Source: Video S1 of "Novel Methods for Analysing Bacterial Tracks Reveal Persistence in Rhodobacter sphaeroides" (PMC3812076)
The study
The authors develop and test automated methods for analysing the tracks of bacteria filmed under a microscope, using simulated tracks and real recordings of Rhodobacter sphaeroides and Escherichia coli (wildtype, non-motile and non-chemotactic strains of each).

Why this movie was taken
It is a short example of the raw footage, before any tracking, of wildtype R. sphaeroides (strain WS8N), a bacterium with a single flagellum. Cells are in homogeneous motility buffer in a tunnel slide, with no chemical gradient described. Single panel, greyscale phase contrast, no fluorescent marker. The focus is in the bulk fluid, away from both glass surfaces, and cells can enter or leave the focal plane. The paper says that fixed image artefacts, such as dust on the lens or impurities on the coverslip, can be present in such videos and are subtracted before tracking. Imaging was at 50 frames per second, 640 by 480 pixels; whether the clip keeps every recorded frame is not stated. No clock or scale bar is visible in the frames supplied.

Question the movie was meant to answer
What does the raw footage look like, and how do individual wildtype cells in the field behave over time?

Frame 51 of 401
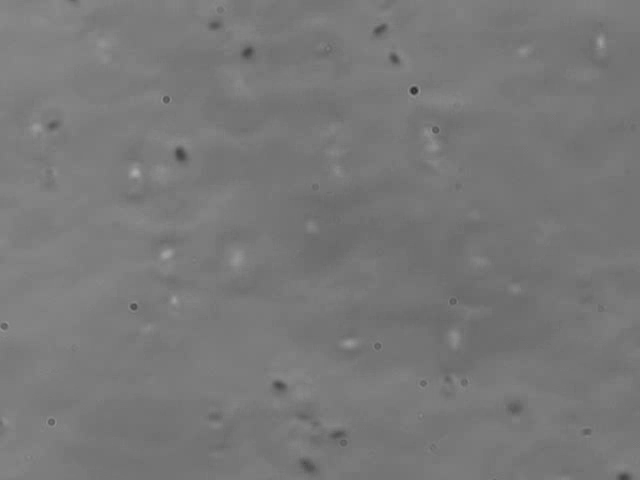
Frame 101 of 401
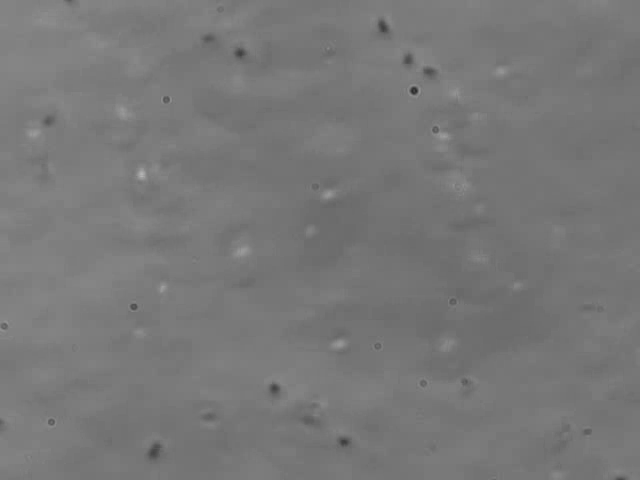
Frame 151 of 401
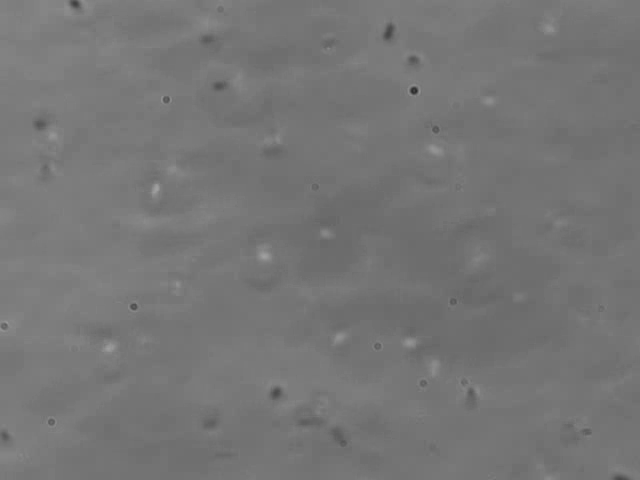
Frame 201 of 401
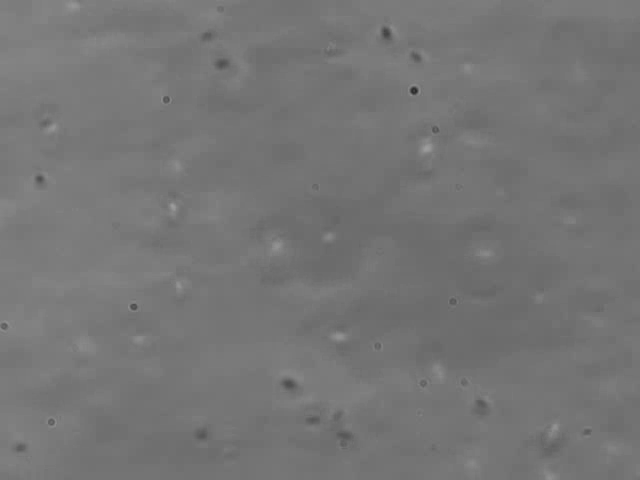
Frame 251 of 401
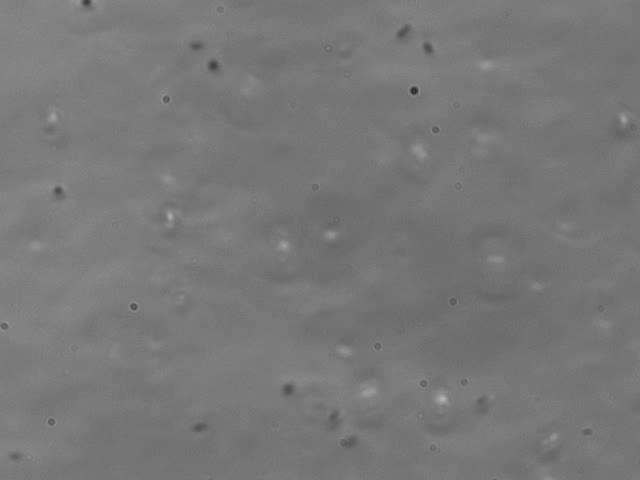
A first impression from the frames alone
A non-travelling cell turns in one direction and repeatedly switches its rotation off and on. Seen: the rod holds its axis at about frames 20-48, then turns by tens of degrees per frame. It is almost still again at about 105-121, then turns at about one revolution per eight frames, always in the same apparent direction. It turns again from about 225 and becomes less regular after 301. The 16-frame still interval is similar in length to the pauses of true swimmers here (about 16-35 frames). Known: the R. sphaeroides motor turns one way and stops intermittently. Inference: this free cell may be a long, in-focus readout of motor stops that does not depend on translation, whereas runners leave within a second or so.

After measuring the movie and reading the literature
One drifting bacterium spins, stops and restarts
One free-floating Rhodobacter cell that does not swim away turns end over end about five to six times a second and twice falls still for a quarter to half a second, but its turning direction reverses on screen, possibly because we come to see the same spin from its other side.

The tests that would prove the mechanism cannot be run: the non-motile and non-chemotactic recordings are not supplied and the flagellum is not visible. What follows concerns one rod, with one further cell as weak support.

R. sphaeroides swims with one flagellum whose motor turns one way and stops at intervals (PMC9198570). The first reader proposed that a non-swimming rod near the top edge shows those stops through its body angle.

Seen: the rod spins and falls still. Its axis is quiet at frames 20-47 and 108-120, and turns by 33-45 degrees per frame in four bouts, about five to six turns per second if the clip runs at 50 frames per second. Two gradual starts settle the direction despite the 180-degree ambiguity. Shuffling the steps gave no comparable still runs. Its neighbour does not spin, and the two drift alike.

Not confirmed: one constant direction. From 70 to 105 the rod turns the other way, and around 193-224 and after 307 the sense is mixed. This meets the first reader's refuting test as written. Yet a steady spin appears to reverse when its axis tips past the image plane. At the first reversal the rod's elongation still rises and falls every four frames, as in continued spin seen edge-on, and fits keep 40-50 degrees per frame in both senses. Against this, only one of two full reversals shows such a crossing, the fit windows overlap, some fits are poor, no true-reversal model was compared, and the raw angle almost pauses at 64-69. Geometry is therefore likely, not shown.

That the quiet intervals are motor stops is inferred. Their lengths, 0.54 and about 0.3 s, resemble published means, but there are two, and rotation about the long axis would be invisible. A damaged or coiled filament, a dividing pair or attached debris could each give spin without travel.

A second drifting cell in this movie spins in bouts of both senses; it was not fitted. In the second movie none of 1,534 tracks is a comparable interior spinner; the 11 weak hits all lie at an edge. The test recovers the rod under simulated overlay, though fainter spinners were not tried.

The source paper censors diffusive-looking tracks, names defective motility apparatus as one cause, and says orientation could not be determined. I read its Methods, keyword passages and Figures 1, 9 and 10, not the others. Tethered cells that rotate and stop, and spinning doublets, are already described. This is a new case of a known kind, of modest interest.

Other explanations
1. True motor reversal: goes against established one-way rotation (PMC9198570) and the 4-frame elongation rhythm at the first change. Not excluded at the second change or in the second cell. About 10%.
2. Brownian turning or flow as cause of the spin: very unlikely; step sd is 4-5 deg when still, and the neighbour in the same fluid does not spin.
3. Quiet intervals are spin about the long axis, not motor stops: invisible in two dimensions, about 20-25%. Abrupt restarts favour a stop.
4. Joined dividing cells: PMC9198570 says such doublets spin before separating. The rod is the longer of the two dark cells (elongation up to 2.3); no constriction resolved. About 20%; would still be motor-driven.
5. Aliasing: excluded at 2 onsets by gradual ramps. Whether the clip keeps every frame is not known; S1 and S2 decorrelate alike over 2 frames, which does not fix the clock, so seconds are conditional.
6. Flagellum held by drifting debris: none seen, not excluded, about 10%.
Rivals 4 and 6 overlap with the best explanation, so these figures do not sum to 100%.

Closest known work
PMC9198570 (opened in passages), nearest: one-way R. sphaeroides motor, tethered cells rotate and stop, filament coils against the body in a stop, dividing doublets spin before separating. Same: intermittent body rotation. Different: tethered to glass, or doublets. Left as new: a body-angle trace of 1 free, non-travelling cell whose spin axis seems to drift past the image plane.
PMC3812076 (source, opened): stop durations from translation; such tracks are censored.
PMC4208361 (Rosser 2014): could not be opened; known by citation only, so it may contain something closer.
PMC5711944 (abstract in search only): Pseudomonas putida wraps flagella; those cells travel.

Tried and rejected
'Always one direction' (rejected). Centroid orbit as a sign of tethering: no peak at the spin rate. Matching S1 within S2: no match. First overlay control gave 0 hits for the unpainted rod, probably because a dilation of zero iterations filled the mask; rerun without it gave 59. First windowed fit returned nothing, rerun. A travelling dark cell at (516,413), frames 54-89: axis steps average 55 deg in size, dominant frequency near the aliasing limit, no rate claimed. The second cell's tracker is not trusted after about 310, where the cell fades. The first reader's swimmer pauses (16-35 frames) were not remeasured.

